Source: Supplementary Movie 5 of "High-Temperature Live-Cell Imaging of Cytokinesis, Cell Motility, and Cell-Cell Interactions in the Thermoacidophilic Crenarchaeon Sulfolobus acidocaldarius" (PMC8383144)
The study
The authors set up a heated oil-immersion microscope to film live cells of the heat- and acid-loving archaeon Sulfolobus acidocaldarius near its growth temperature, and use it to describe how single cells behave and divide.

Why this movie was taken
It is a representative example chosen to follow one cell for a long time after its birth, among other cells. The cells are wild type (DSM 639), unsynchronised, untreated and unlabelled, in conditioned Brock's medium at 75°C, on uncoated glass streaked with patches of gelrite-solidified medium to help attachment. Single panel, differential interference contrast (DIC), 100X oil objective plus 1.5X lens; grey shading is optical relief, not a fluorescent marker. The methods give one image every 10 s; the printed clock (h:min:s) runs from 00:00:00 to 01:48:20. About half of the file's frames may be repeats. Scale bar 2 µm. No label marks which cell is followed.

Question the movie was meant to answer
What does an individual cell do after its birth, in position, shape and relation to its neighbours and the surface?

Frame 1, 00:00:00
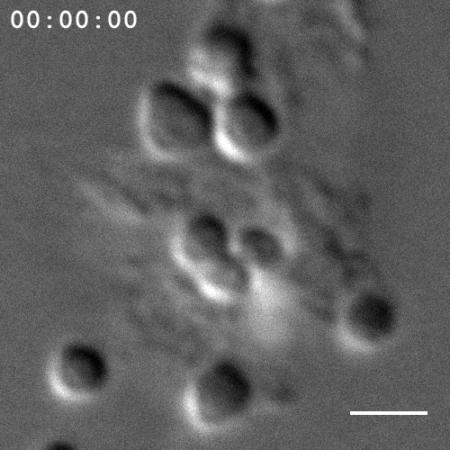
Sulfolobus acidocaldarius lives in hot acid behind a tetraether-lipid membrane and a protein S-layer, with no rigid polysaccharide wall. Other work shows that it divides with an ESCRT-III machinery: CdvA and CdvB set up a mid-cell ring, proteasomal removal of CdvB allows CdvB1 and CdvB2 to constrict, and Vps4 disassembles the polymers. After a short G1 and S phase, cells normally spend most of the cycle in G2, growing before the next division. Surface filaments, including archaella and several pili, support swimming and adhesion. The movie asks whether a newborn cell stays beside its sister, moves off, settles or changes shape at 75°C.

The population begins at mixed stages, as expected without synchronisation. Several cells are single rounded cocci about 1.3–1.8 µm across, while a larger one is angular, consistent with a flexible envelope pressed by contact or adhesion. In the central group, two small lobes meet at a deep notch, so they are probably a cell in late constriction or freshly separated sisters; two touching cells remain possible. A third small cell lies against them. Uneven material around the cells is probably gelrite, which may help hold them. One frame cannot establish attachment, or which cell is being followed.

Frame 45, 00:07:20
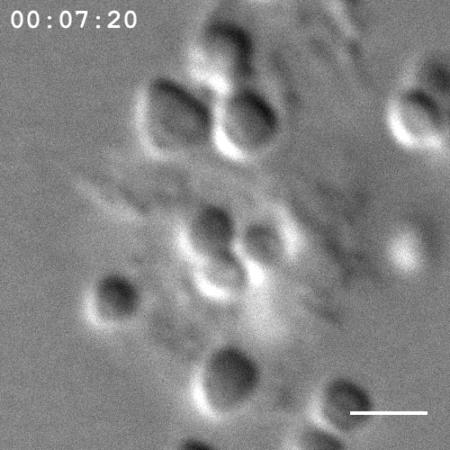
The central pair looks more like two separate cells: the lobes round up, and the outer edge they shared as a nearly smooth contour now dips where they meet. This favours late division or freshly separated sisters over a cell entering constriction, probably as CdvB1/CdvB2 constriction ends and envelope tension rounds each half. A slight tilt could also expose the notch, and DIC cannot show whether a membrane bridge remains. The lobes stay together, with the third small cell still against the lower one.

The population splits into held and loose cells. The upper trio and central group barely move over seven minutes, so they are probably anchored by pili, gelrite or both. Nearby, a small coccus apparently shifts over 2 µm to meet the larger lower cell by 01:00, stays beside it through 04:20, then is gone 20 s later; a similar cell touches the same side at 06:20 and has left by 07:00. Contact there is made and broken repeatedly rather than becoming lasting adhesion. Other cells come and go, whether by pilus-driven twitching, swimming or drift; at these intervals, their identities are uncertain.

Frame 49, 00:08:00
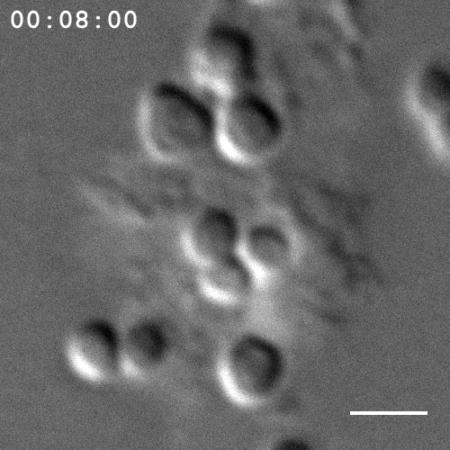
The loose cells are turning over within 20 s while the anchored ones stay put. The lone small coccus leaves its place by 07:40, when a similar coccus sits against the larger lower cell. By 08:00 that spot is empty and two small cells lie together farther out. They are more likely mobile cells meeting than new sisters, since no constricting parent was there beforehand. The pair on the other side of the lower cell has also left. Aap-pilus twitching could explain these moves: other work at 75°C finds that this species moves over glass in jumps that need Aap pili but not archaella, while poorly attached mutants roll away in the chamber's convection (PMC11178785). Nothing here separates pulling from flow.

The lower cell itself is only weakly held: it shifts roughly 0.6 µm and looks rounder, more than the slight common drift of the other groups. It may pivot on a few pili, or have been nudged by its visitor.

The central two lobes remain together with their third neighbour. Their notch is clearer partly because focus improved, so this does not show further separation.

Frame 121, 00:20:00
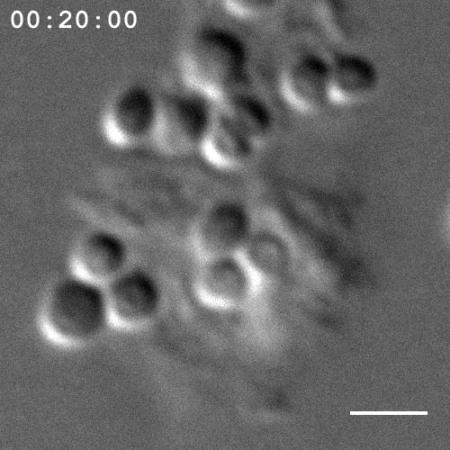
Two neighbours in the upper trio divide within about two minutes of each other. The large angular cell has a straight upper edge at 16:20, a dip there by 17:00–17:20, and two bodies with a gap between them by 18:40. Its size was therefore probably late-cycle growth rather than only flattening by contact. The round cell on its right is intact through 18:40, shows an oblique cleft at 19:20, and is two lobes by 20:00; no visitor approaches, so this is very probably a second division. Splitting in place within a few minutes fits ESCRT-III rings, though none is visible here; other work reports about 10 min for furrowing (PMC12207459), so early furrowing may be hidden. The daughters stay side by side.

The central lobes round up and gain a clear gap by 13:20, their centres moving from roughly 1.1 to 1.4 µm apart, strengthening the case for sisters that still touch.

Elsewhere, a coccus present by 09:00 holds its spot and others gather around it. One joins by 13:20; the weakly held larger cell leaves its site by 15:20, and from 16:00 swings back and forth around the coccus in 20 s steps. Pili could tether the first cell while letting its partners pivot.

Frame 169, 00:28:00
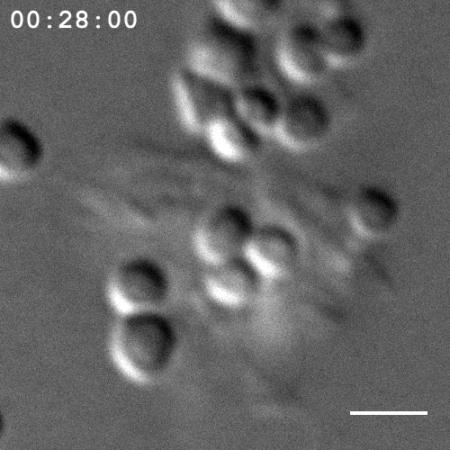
Birth does not decide whether sisters stay together. Of the angular cell's two daughters, one stretches outward at 20:20–20:40 and is gone by 21:00, while the other stays wedged among its neighbours and becomes angular. Crowding or surface adhesion probably deforms its flexible envelope, though sharper focus exaggerates its facets at 28:00. The two daughters of its right neighbour do the opposite: their oblique cleft opens into a boundary by 20:40, and they remain pressed together as two round cells through 28:00.

Contact is selective but reversible. In the lower trio, the larger cell swings back around the nearly stationary coccus by 20:20, then stays against it, whereas their small partner has separated by 23:40. Upper right, a coccus that appears beside a docked pair at 21:00 creeps about 1.6 µm toward the right-hand sisters and touches the smaller one by 28:00. Other work shows that retracting Aap pili drive twitching in this species (PMC11178785), so they could be pulling it, although drift remains possible. The central trio holds together. Its altered relief at 28:00 is mainly refocusing.

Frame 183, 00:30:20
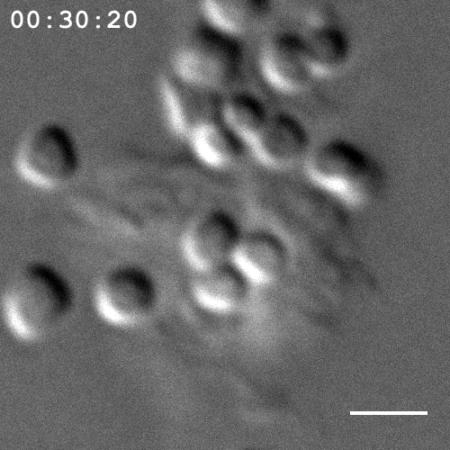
Contact recruits cells at one end of the upper group and breaks below it. Beside the two right-hand sisters and the coccus that crept up to them, a newcomer that had been waiting to the right probably covers about 1.9 µm in a 20 s step: its site is vacated at 28:40 as a similar cell docks at the row's end. The crept-in coccus then pivots about 20° around the smaller sister, which suggests that the newcomer tugs or nudges it. Aap pilus retraction would suit this stepwise pull, but passive drift is possible. Another coccus appears near the vacated site by 30:00 and is gone at 30:20, when the row's end looks elongated. That is more likely this cell overlapping the first than division. The sisters themselves keep their contact.

Below, the larger cell stays against its coccus through 30:00, then leaves by 30:20; the similar cell now about 2.3 µm away, not touching, is probably the same one. Adhesion lasting ten minutes therefore still breaks within 20 s, perhaps through pilus release. The central trio stays together, sharing only the field's slight drift.

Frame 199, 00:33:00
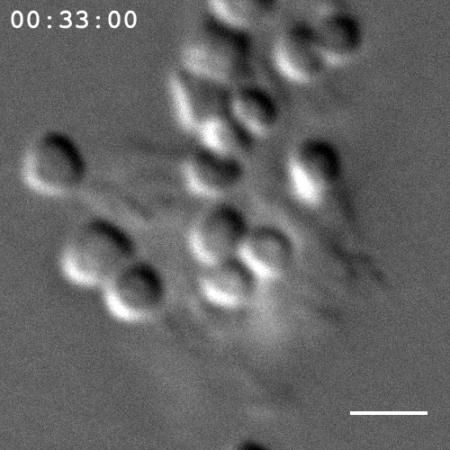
Contacts are exchanged rather than simply lost. In the upper row, the coccus that had crept in from the right moves about 2 µm relative to its neighbours: it swings around the smaller sister by 30:40, pauses between the sisters and the row's end cell until 32:00, then slips along the larger, bright sister to sit beneath it by 33:00, leaving the other two. This go-stop-go movement fits Aap pili gripping and retracting in turn, though passive rolling over sticky neighbours is possible. The two sisters, born near 19:20, keep their contact while this rover passes around them, so the adhesion between them is the firmer one.

The row's end cell becomes compact by 31:20 with no second daughter beside it, supporting overlap or reorientation over division.

Below, a large cell, probably the one that had left, is back against its coccus by 31:20. It then pivots about 20° around it, while a smaller visitor comes and goes. Pilus release may therefore have been incomplete, with a filament still tethering it, but chance re-adhesion is equally possible. The central trio remains together.

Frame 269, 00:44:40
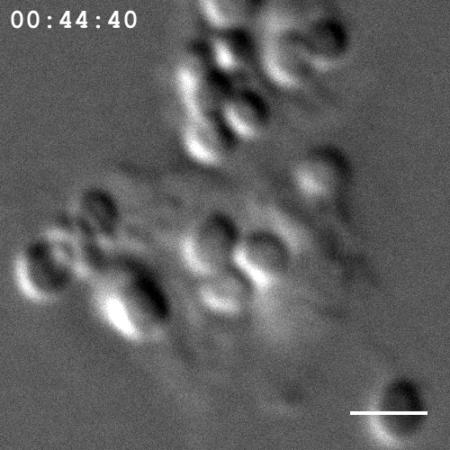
The remaining daughter of the angular cell now leaves its birthplace, and another cell in the upper row divides. The rover pulls away from the row at 35:40; by 36:00 the wedged, triangular daughter has slid out behind it, about 17 min after its birth, and it rounds up as both reach the left-hand coccus by 37:00. Coccus and companions then creep together about 2.7 µm toward the lower pair, reaching it by 44:40. The central trio shows no such movement, so this is not field drift. Slow, shared motion at about 0.3–0.4 µm/min suggests Aap pili pulling against the surface or the lower cells, though flow dragging a loose cluster remains possible.

In the row, the pale angular cell that had been there from the start splits in place: a faint cleft appears by 40:00–40:40 and two bodies stand in its outline by 41:40. No cell is seen arriving, so division is likelier than overlapping newcomers, though a cell coming in from above cannot be excluded. The right-hand sisters below it stay together while a visitor docks against them from 36:40 to 44:00.

The lower pair loses its notch by 41:20, most likely because one cell slid over the other; nothing here establishes fusion.

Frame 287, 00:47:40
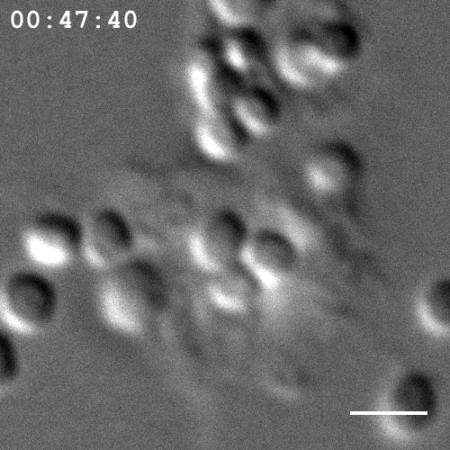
The travelling cluster comes apart quickly after a slow phase. Through 46:00 its members stay crowded, with the small coccus edging toward the large lower body. By 46:20 the outermost coccus has left its place, and the blurred body it had overlapped becomes a strongly contrasted cell beside the small coccus. By 46:40 a free coccus lies about 2 µm from the vacated place. Loss of adhesion, perhaps through pilus release, would let cells drift or be carried away, and a push from a mobile visitor could also break the contact. Two free cocci touch nearby at 47:20. By 47:40 the cells there have moved 1 µm or more, though their identities are uncertain.

The large lower body shows a sharper cell lying over a paler one at 46:20 and only the paler, broader one by 46:40. One overlapping cell has probably left it, which supports the sliding interpretation over fusion; that cell, or the outermost coccus, is the free one. A cell tilting could also change the relief.

The small coccus ends about 0.7 µm closer to the lower cell. The central trio still holds together, so adhesion differs from cell to cell within the same field.

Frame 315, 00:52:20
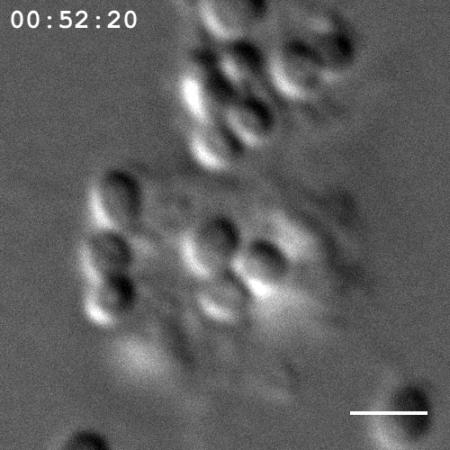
The cells are also exchanging in depth, so a neighbour can leave the focal plane without swimming away. The large lower body pulls back about 1 µm from the small coccus by 48:40, now a sharply outlined single cell. By 49:00 a diffuse patch lies about 1 µm to the side and a coccus has come up beside it; at 49:20 one body of uneven relief stands there, probably the two overlapping; from 49:40 only the diffuse patch remains, and it persists through 52:20. Probably the large cell has lifted off the glass but is still held by pili or gelrite, while its visitor touched and left within 40 s; a free cell would be expected to drift away. The paleness at 47:40 may therefore have been partly early lifting.

The reverse follows: a faint patch appears beside the small coccus at 51:20, and a sharp small cell touches it by 52:20. This is probably a cell settling from the medium, not a daughter, since the coccus was neither large nor constricting. Its upper partner, the strongly contrasted cell from the cluster, is docked by 48:40 and stays throughout, as does the central trio.

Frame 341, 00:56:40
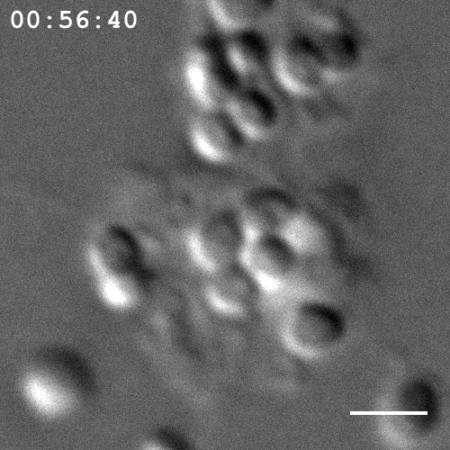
A roving cell transfers from one group to another by moving along their surfaces. The upper partner of the small coccus pulls away and deforms by 53:00. By 54:00 a similar cell lies against the end of the upper row; it rounds that end by 54:40, slows to about 0.5 µm over the next 80 s, and meets the central trio by 56:40, leaving the row. This fast-slow-fast path along neighbours fits Aap pili attaching, retracting and releasing, but rolling over sticky cells or archaellum-driven motion could look similar. The trio keeps its arrangement.

Settling also adds neighbours: the diffuse patch beside the trio is replaced by a sharp coccus by 53:00, which stays, probably a cell descending to the glass.

On the left, the remaining two cells become compact with an overlapping outline by 53:00, more likely sliding or tilting than fusion. The blurred patch below them shifts about 1 µm, then fades by 56:40 as a defocused cell appears about 3 µm away. That may be the tethered cell finally released, or simply a new visitor.

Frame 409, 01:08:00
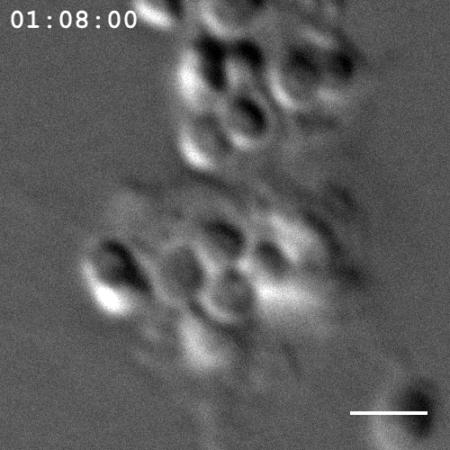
The central trio stops behaving as a fixed unit: the roving cell wedges into it, and one member swings aside. From 57:20 to 58:40 the rover moves about 1 µm into the gap, and the upper-left cell shifts outward. That cell returns most of the way by 01:01:40, holds until 01:05:00, then is pushed out again and lies fully aside by 01:07:40 as the rover goes deeper. Overall it pivots about 50° around its lower neighbour while staying about 1.4 µm from it, so that contact acts as a hinge while its contact with the right-hand cell opens. The rover may be pulling itself in by Aap pili; the return suggests elastic tethers, but drift or renewed pulling could look similar.

The coccus beside the trio stays through 01:01:20 and is gone 20 s later, so settling there lasted under ten minutes. The pale patch below is back by 57:00, moves about 1.7 µm toward the trio by 58:40, and lies just under the lower cell by 01:05:00. This is more like a defocused cell creeping in on a tether than gelrite, and weakens the idea that the tethered cell had been released. The upper row holds, with no division seen.

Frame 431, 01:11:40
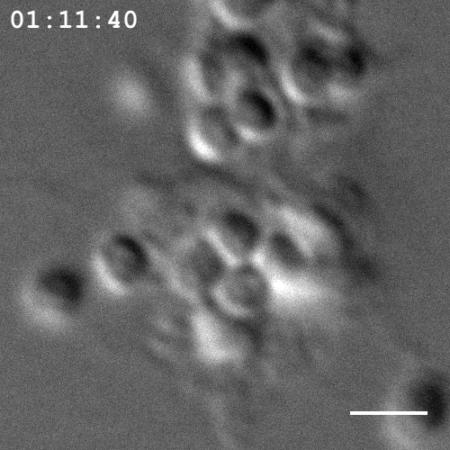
Overlapping cells separate in sudden steps, while the cells around the rover settle into tighter contact. The left pair, compact since about 53:00, holds through 01:10:00. By 01:10:40 it is two complete cocci with centres about 1.5 µm apart, and the released one then edges to about 1.9 µm and blurs. No constriction precedes this, so it supports two stacked cells coming apart rather than a division. Fast release followed by slow movement suggests lost adhesion, perhaps with a pilus still tethering the cell as it lifts, though slow drift could look the same.

The upper row probably loses a cell similarly: its strongly contrasted left-hand body thins between 01:11:00 and 01:11:40 as a defocused patch appears about 1.7 µm away. Lifting off the glass is likely, although a passing visitor could have produced the patch.

In the central group, the displaced cell swings back slightly against the rover by 01:09:20, and their shared boundary becomes straight and persists. Adhesion or crowding is probably flattening their flexible envelopes, so the rover now seems to be integrated rather than passing through.

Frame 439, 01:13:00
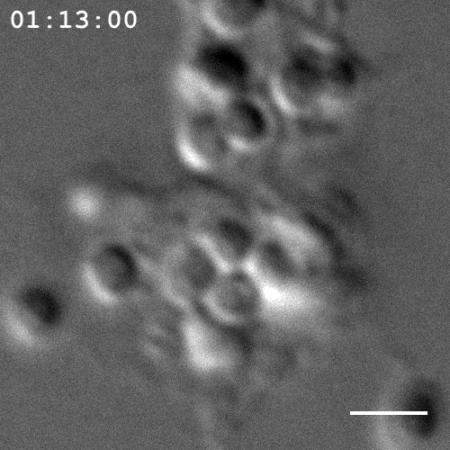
A free cell passes through the medium beside the two groups, while nearly all the surface-held cells stay put. The defocused patch left of the upper row travels about 3 µm in 80 s, unevenly, with its largest step about 1.7 µm between 01:12:20 and 01:12:40. It sharpens into a single coccus for those two frames, then blurs above the left coccus by 01:13:00, so it dips into the focal plane and leaves it again without yet docking. Brownian motion or convection could do this, as could archaellum-driven swimming or a pilus tether.

In the upper row, the two bodies left by the division near 40:00 have become one strongly shaded body by 01:12:00. Either one of them has gone, and is perhaps the cell now passing, or it has slid over the other; the thin relief of both at 01:11:40, with the patch already outside, leaves this open. A late departure of a daughter is therefore possible but not established.

The recently released left coccus jumps to about 2.3 µm from its former partner by 01:12:00, then holds there, probably re-anchored or on a taut pilus. The rover's flat contact persists, supporting stable adhesion.

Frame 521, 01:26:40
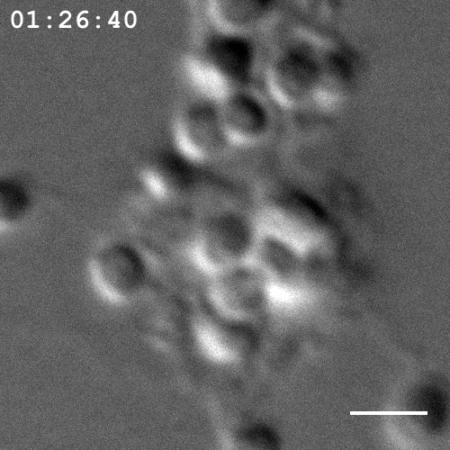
The packed central cells rearrange, so the rover is not permanently integrated as I had suggested. Its flat contact with the displaced cell dissolves by 01:16:00, when a shaded edge appears farther out, and the group stays blurred together through 01:23:20. By 01:23:40 the right-hand cell's surroundings have broadened; probably the displaced cell has swung back some 50° on its old hinge while the rover was squeezed out over the right-hand cell. The two could have swapped roles, and tethers or Aap pili could drive this. At 01:26:40 the top cell briefly stands clear as one round cell, about 1.5 µm from the lower cell.

On the left, the released coccus behaves as if tethered: it steps back from 2.3 µm to touch its partner at 01:15:40, slips to 1.6–2.0 µm, touches again by 01:21:20, swings some 80° around it by 01:23:00, and is off by 01:23:40.

The passing visitor, or a cell like it, docks below the upper row by 01:14:20 and stays. The defocused body below the central group opens into two lobes by 01:21:40, and by 01:23:40 one bright cell lies beside it, soon gone; an overlapping visitor or an unfocused division are both possible.

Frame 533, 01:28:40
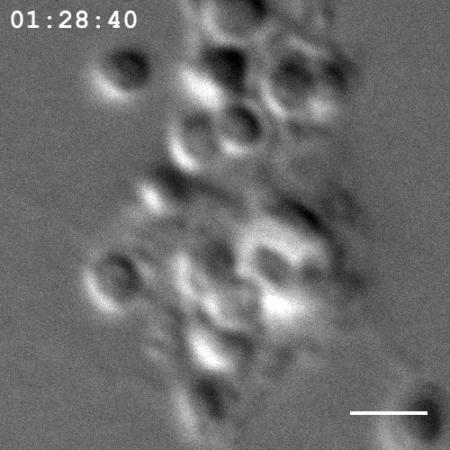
The central group falls back into its packed arrangement and then holds. By 01:27:00 its top cell has moved about 0.4 µm, relative to its neighbours, toward the lower cell, and its sharp lower outline is lost where the two meet, much as it was before it stood clear at 01:26:40. It has probably slid partly over the lower cell or tilted, perhaps pulled by a pilus, so the clear view was a brief excursion. Since their spacing shortens, the contact is not a simple hinge of fixed length, as I had suggested. The overlap is not constriction or fusion.

A loose coccus moves along the left side of the groups: about 1 µm by 01:27:20, then probably some 3 µm up beside the row by 01:27:40, a pause, and a retreat and return by 01:28:40. It stays near focus and never docks. Pauses, jumps and reversals near the glass resemble the saltatory, poorly directed twitching that Aap pili drive in this species (PMC11178785), but swimming or convection could also produce the fast steps.

Below, a defocused cell, possibly one of the recent visitors, reaches the central group by 01:28:40; stable adhesion is unproven. The upper row is unchanged.

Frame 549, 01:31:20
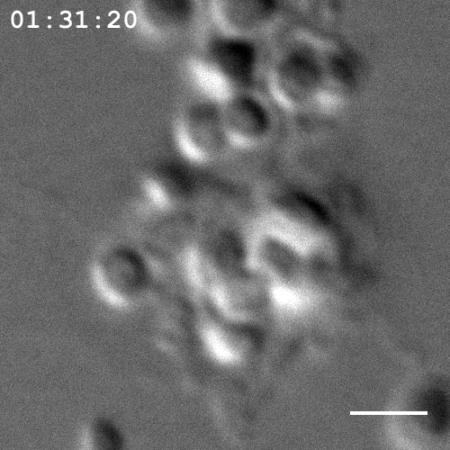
Contact again fails to hold the loose cells, while the surface-held groups keep their arrangement and share only about 0.3 µm of common drift. The defocused cell that had reached the central group edges outward by 01:30:00. A similar cell lies nearly 2 µm to the side at 01:30:40, brushes the lower side of the left coccus at 01:31:00, and is in sharper focus some 3 µm farther away by 01:31:20. If these are one cell, it touched both neighbours for well under two minutes in all before coming down closer to the glass.

The coccus beside the upper row is missing from its place at 01:29:20, and a likely match is back nearby at 01:30:00. It travels about 2 µm to the row's edge by 01:30:40, then only some 0.7 µm along it, to lie beside the top cell. Slowing at contact suggests Aap pili or sticky envelopes catching a mobile or drifting cell, so it may now be docking, contrary to its earlier passes. No cell constricts.

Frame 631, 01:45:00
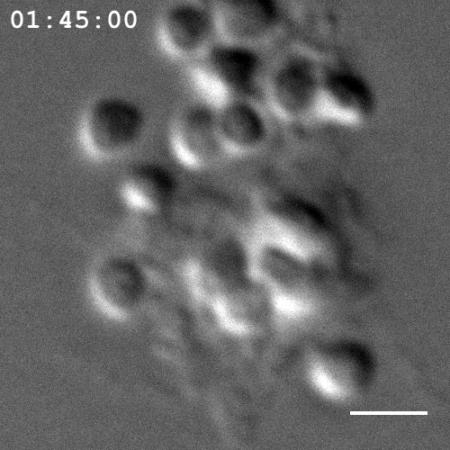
Some surface contacts last while others give way, with the cell below the central group leaving slowly and then abruptly. It stays in place through 01:38:00, by 01:42:40 is about 0.3 µm farther out and fainter, and between 01:43:00 and 01:43:20 it goes. This fits a pilus or sticky envelope yielding before release, although lifting off the glass would also dim it. The strongly contrasted cell now about 3 µm away may be the same one, but another coccus roamed that area from 01:39:40.

The left coccus keeps the place that a small coccus has occupied since the left pair parted at 01:10:40, over half an hour, and the one beside the top of the upper row has also settled; the cell that came down near the left coccus at 01:31:20 was gone 20 s later. A newcomer probably reaches the row's right end by 01:38:00. That end is compact again by 01:45:00, suggesting Aap pilus retraction or overlap.

A loose coccus comes along the row from 01:43:20, touches its left edge at 01:44:40 and is clear of it 20 s later, as the small cell below shifts about 0.4 µm, perhaps nudged. The central cells hold their arrangement; no division is resolved.

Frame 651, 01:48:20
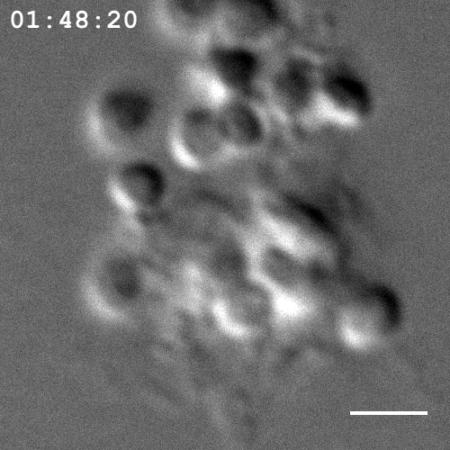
Brief contacts give a loose coccus no lasting hold, while the held groups largely keep their places. Waiting about 1 µm left of the upper row through 01:45:20, it touches the row by 01:46:00. A similar cell is about 1 µm clear at 01:46:40, touches again by 01:47:20, meets the small cell below by 01:48:00 and is off again 20 s later. The row's upper coccus also vanishes by 01:46:40 and a blurred one returns by 01:48:00, so the two may have swapped. Pilus grip and release, swimming or convection could all drive this.

The cell below the central group moves about 1.2 µm in 20 s, slows by 01:46:00, then stays near the group's edge within about 0.5 µm, probably caught by a pilus or gelrite. The settled left coccus blurs in place, perhaps lifting while tethered.

No division occurs here. Over 108 minutes, well short of a cycle, sisters may stay or part; adhesion varies between cells.

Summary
*Sulfolobus acidocaldarius* cells balance adhesion against mobility within a flexible S-layered envelope, while ESCRT-III-driven constriction, known from other work, produces new cells. All three cells of the original upper trio appear to divide in place. A large angular cell dips at 17:00 and is two bodies by 18:40; its right neighbour clefts at 19:20 and is two by 20:00; the pale top cell splits between 40:00 and 41:40, the least certain of the three. The central pair, probably sisters from a division at or before the start, gains a gap by 13:20 and stays together past 56:40.

Loose cells meet, pause, swing around partners and leave, often within 20 s. A small cluster creeps about 2.7 µm by 44:40, then disperses. A rover reaches the central trio at 56:40 and wedges in, and one member pivots about 50° by 01:07:40. The group repacks by 01:23:40 and largely holds to 01:48:20, when more cells surround both groups than at the start. Aap pili, archaella, gelrite, flow and focal depth could all contribute, and none is separately visible.

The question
The movie answers this partly. A newborn cell has no single fate. Of the angular cell's daughters, one leaves by 21:00; the other stays wedged and angular until 36:00, then slides out behind a rover, rounds up and joins a left-hand coccus. It is probably one of the two small cells left there at 48:40, of which one stays and the other becomes the rover that enters the central trio. The right neighbour's daughters instead appear to stay in contact from 20:00 to the end, nearly 90 min. The central pair shows probable sisters staying almost in place, then yielding when another cell intrudes.

The followed cell is unmarked, and parentage of the central pair is inferred. Overlap and defocus break identities after about 39:40 on the left and after 01:16:00 in the centre. Surface attachment is inferred from lack of movement, and no newborn is seen to complete a cycle.

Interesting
1. Mobile cells often slow on contact, as at 53:00–56:40 and 01:30:00–01:31:20, which could let settled cells seed microcolonies. Slowing is fairly clear, but active recruitment is uncertain. Other work finds that movement over glass needs Aap pili but not archaella or Ups pili (PMC11178785); compare contact times in those mutants, with inert beads to measure convection.

2. Cells pivot around neighbours: a lower cell at 16:00–20:20, a trio member at 57:20–01:07:40, which returns on the way, and a left coccus that leaves and retouches its partner at 01:12:00–01:23:00. Contacts may act as localised, elastic tethers. I am moderately sure of the pivoting and unsure of the tether. Label pili in live cells, or pull cell pairs apart with optical tweezers in wild type and pilus mutants.

3. One pair of sisters parts within minutes while the pair beside it, born at almost the same time, stays together. Chance, crowding or unequal inheritance of pili could decide this. The different fates are fairly clear; the cause is a guess. Follow many births in wild type and Aap mutants with pili labelled.

